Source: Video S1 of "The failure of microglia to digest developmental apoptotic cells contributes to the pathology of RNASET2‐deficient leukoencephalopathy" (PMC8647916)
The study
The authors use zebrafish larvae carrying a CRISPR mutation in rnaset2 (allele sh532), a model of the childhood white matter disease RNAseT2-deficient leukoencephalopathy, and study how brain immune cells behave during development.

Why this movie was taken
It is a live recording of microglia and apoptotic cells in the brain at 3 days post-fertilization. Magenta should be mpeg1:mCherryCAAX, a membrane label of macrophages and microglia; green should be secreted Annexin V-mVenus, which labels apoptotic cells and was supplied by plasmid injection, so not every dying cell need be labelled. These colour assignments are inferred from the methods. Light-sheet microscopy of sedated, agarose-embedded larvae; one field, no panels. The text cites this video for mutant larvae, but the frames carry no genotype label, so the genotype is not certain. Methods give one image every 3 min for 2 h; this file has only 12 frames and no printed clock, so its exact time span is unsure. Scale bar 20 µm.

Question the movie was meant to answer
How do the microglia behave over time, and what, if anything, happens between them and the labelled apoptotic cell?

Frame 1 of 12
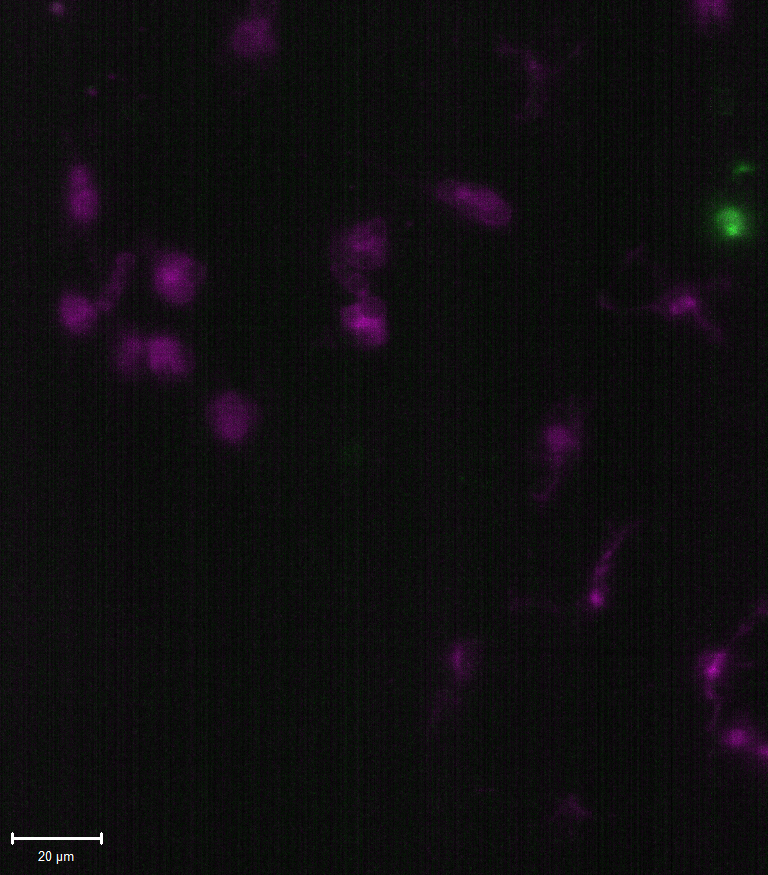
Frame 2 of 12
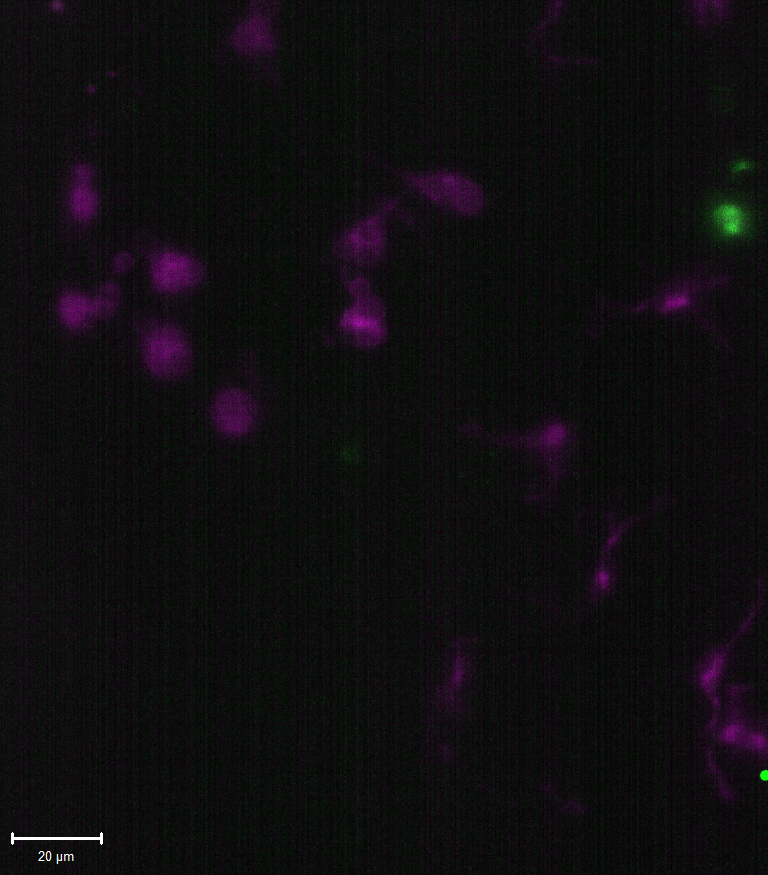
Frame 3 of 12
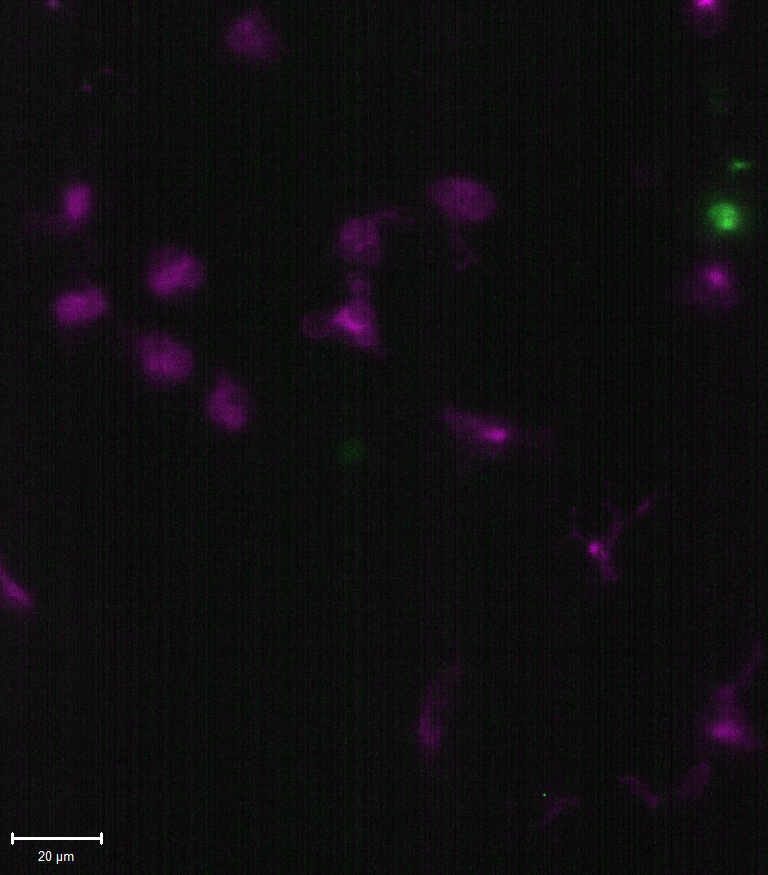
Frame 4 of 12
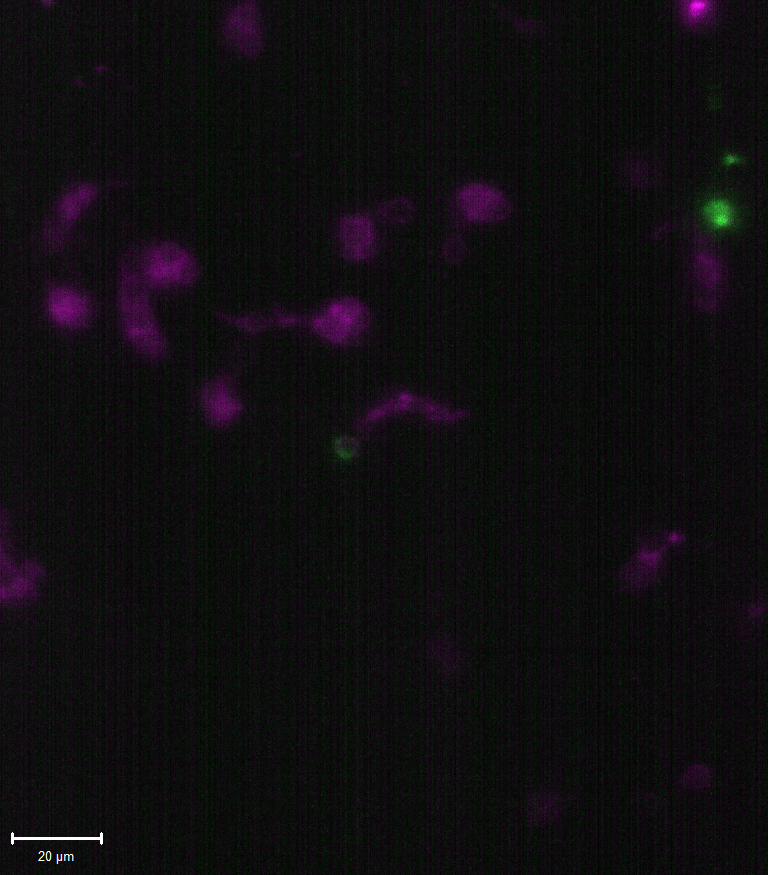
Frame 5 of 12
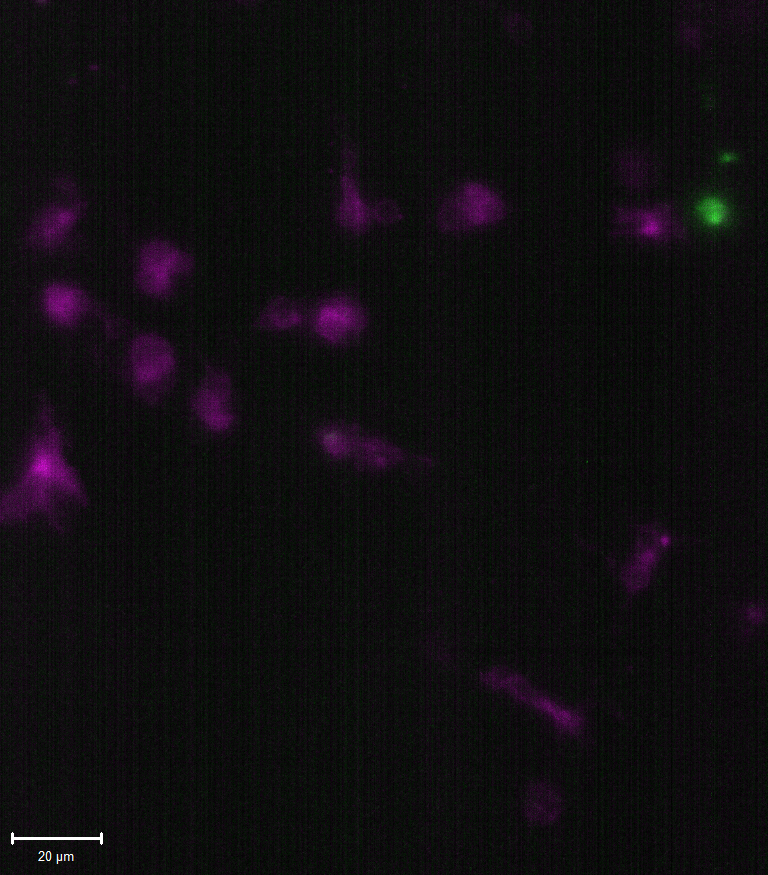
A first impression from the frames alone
Microglia heads for a barely labelled corpse, rings it as Annexin V peaks, then the signal fades inside the cell. Seen: a process points at the faint patch by frame 2, the body follows, an mpeg1 ring surrounds it in frame 4 as Annexin V roughly doubles, then the signal falls stepwise within the moving cell. The first corpse stays bright throughout, so whole-field bleaching does not explain the loss. Established: phosphatidylserine is an eat-me cue and mVenus dims at low pH. Inference: attraction may precede strong phosphatidylserine exposure, or the microglia's contact may promote late exposure. Rapid dimming would also suggest that early acidification works here whatever the genotype.

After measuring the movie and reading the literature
A microglia eats a dying cell, label fades
In one recorded event in a zebrafish brain, an immune cell crawls about 40 µm nearly straight to a dying cell that is already brightening, cups and swallows it, and the death label then fades inside the eater, an event the source paper already prints as still images.

Nothing here tests mechanism: there is one engulfment in one movie, with no z-stack, pH reporter or wild-type recording. What the movie does show is a clean episode of a microglia finding and eating a dying cell, and the first reader described it well.

A round Annexin V-positive patch sits in mid-field from frame 1, already about 20 sd above empty background. Its label rises 2.5-fold by frame 3 and 4.9-fold by frame 4. The nearest branched microglia is about 46 µm away, puts out a process towards the patch in frame 2, and moves almost straight at it. Its three approach steps score 0.90-0.98 for direction; none of 28 other moving-cell steps exceeds 0.9, so no other cell was drawn in (automatic linking).

Two corrections matter. First, brightening begins while the detected leading edge is still about 20 µm away, so contact is not needed to start it. Yet the steepest step is at the contact frame, about 25% above the earlier trend, so a small effect of contact is not excluded. The bright first corpse helps little: a microglia came to 3.1 µm of its centre and left it uneaten without a rise, but contact is unproven. Second, the frame-4 'ring' is partly green leaking into red. After correction the membrane is strong on the side facing the microglia and weak on the far side, as expected of a phagocytic cup (inference).

From frame 5 the remaining green lies inside the microglia, moves with it and is lost by frame 11. The largest drop is between frames 4 and 5, where movement out of the sheet could contribute. The first corpse loses about 7% of its total signal, though 26% of its peak, so bleaching fails. Acid quenching, Annexin V release and proteolysis cannot be separated.

The source paper states that mutant microglia migrate to dying cells, form a cup and phagocytose them. Figure S10c prints this same cell, faint, bright and vanished, and labels it mutant. It plots no trace, and its time labels do not fit 3-minute frames.

The wider ideas are in print. In zebrafish retina a Müller glia process extends before the Annexin reporter appears, and the reporter fades in the phagocyte after LysoTracker co-labelling. The paper that made this construct shows Annexin V appearing in microglia and later disappearing. Only this single intensity trace is left as new. It needs many events, wild-type siblings and a pH-insensitive label.

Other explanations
1. Contact promotes late phosphatidylserine exposure (about 10%). For: largest step (1.93x) at the contact frame, above both extrapolations. Against: rise began earlier. The first corpse is only weak counter-evidence: after bleed correction a microglia came to 3.1 µm of its centre (half-maximum radius about 2 µm) and left without engulfing it and without a rise, so contact there is unproven.
2. Attraction precedes strong phosphatidylserine exposure (about 35% as cause). For: process points at the corpse at frame 2 with label at 30% of peak; 0 of 28 other moving-cell steps aim so directly. Against: label was detectable in frame 1, before that process; brightness also depends on mosaic reporter supply and binding time; no other cell was attracted; the event was selected for ending in uptake.
3. Focus change, or passing above/below (about 12% for the brightening, about 7% for the whole event). For: no z data, large drop at frame 5. Against: cup, displacement of the corpse with the cell, no sharpening.
4. Bleaching (<3%): first corpse keeps about 93% of its integrated signal, though its peak drops about 26%.
5. Bleed-through makes the whole ring (about 5%): explains about half of the frame-4 red, not the facing-side excess.
6. Early acidification is normal in the mutant: cannot tell; no pH measure, no wild type.

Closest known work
PMC8647916 (source; opened): same event in stills, no kinetics.
PMC10820749 (nearest other; opened): zebrafish retina, SecA5-YFP, mpeg1:mCherry, 3-min intervals. A Müller glia process extends before YFP appears; cups; fading of YFP in the phagocyte; LysoTracker co-label then YFP loss; notes reporter acid sensitivity. Differs: those examples are Müller glia, in retina, not rnaset2 mutants.
PMC4553390 (opened): source of the sec-AnnexinV-mVenus construct; microglia reach UV-killed spinal neurons, Annexin V lights up inside them, later disappears. Differs: laser killing, spinal cord, hours.
PMC9674339 (opened): zebrafish brain microglia engulf secA5-labelled neurons, with successful and aborted cups.
PMC13125305 (opened): cathepsin B-depleted microglia acidify cargo more slowly; different gene.
PMC2974414: tried, unavailable.
Left as new: only the frame-by-frame intensity trace of this one event.

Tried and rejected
Whole-field bleaching. Magenta-to-green bleed as the fading spot. Green-to-magenta bleed as the whole ring. Repeated frames. My own earlier claims that a microglia touched the first corpse, and that the corpse sharpens by frame 4, were dropped after a check. Replication in S2/S3. A minute scale. Attraction of other microglia to this corpse: none seen.

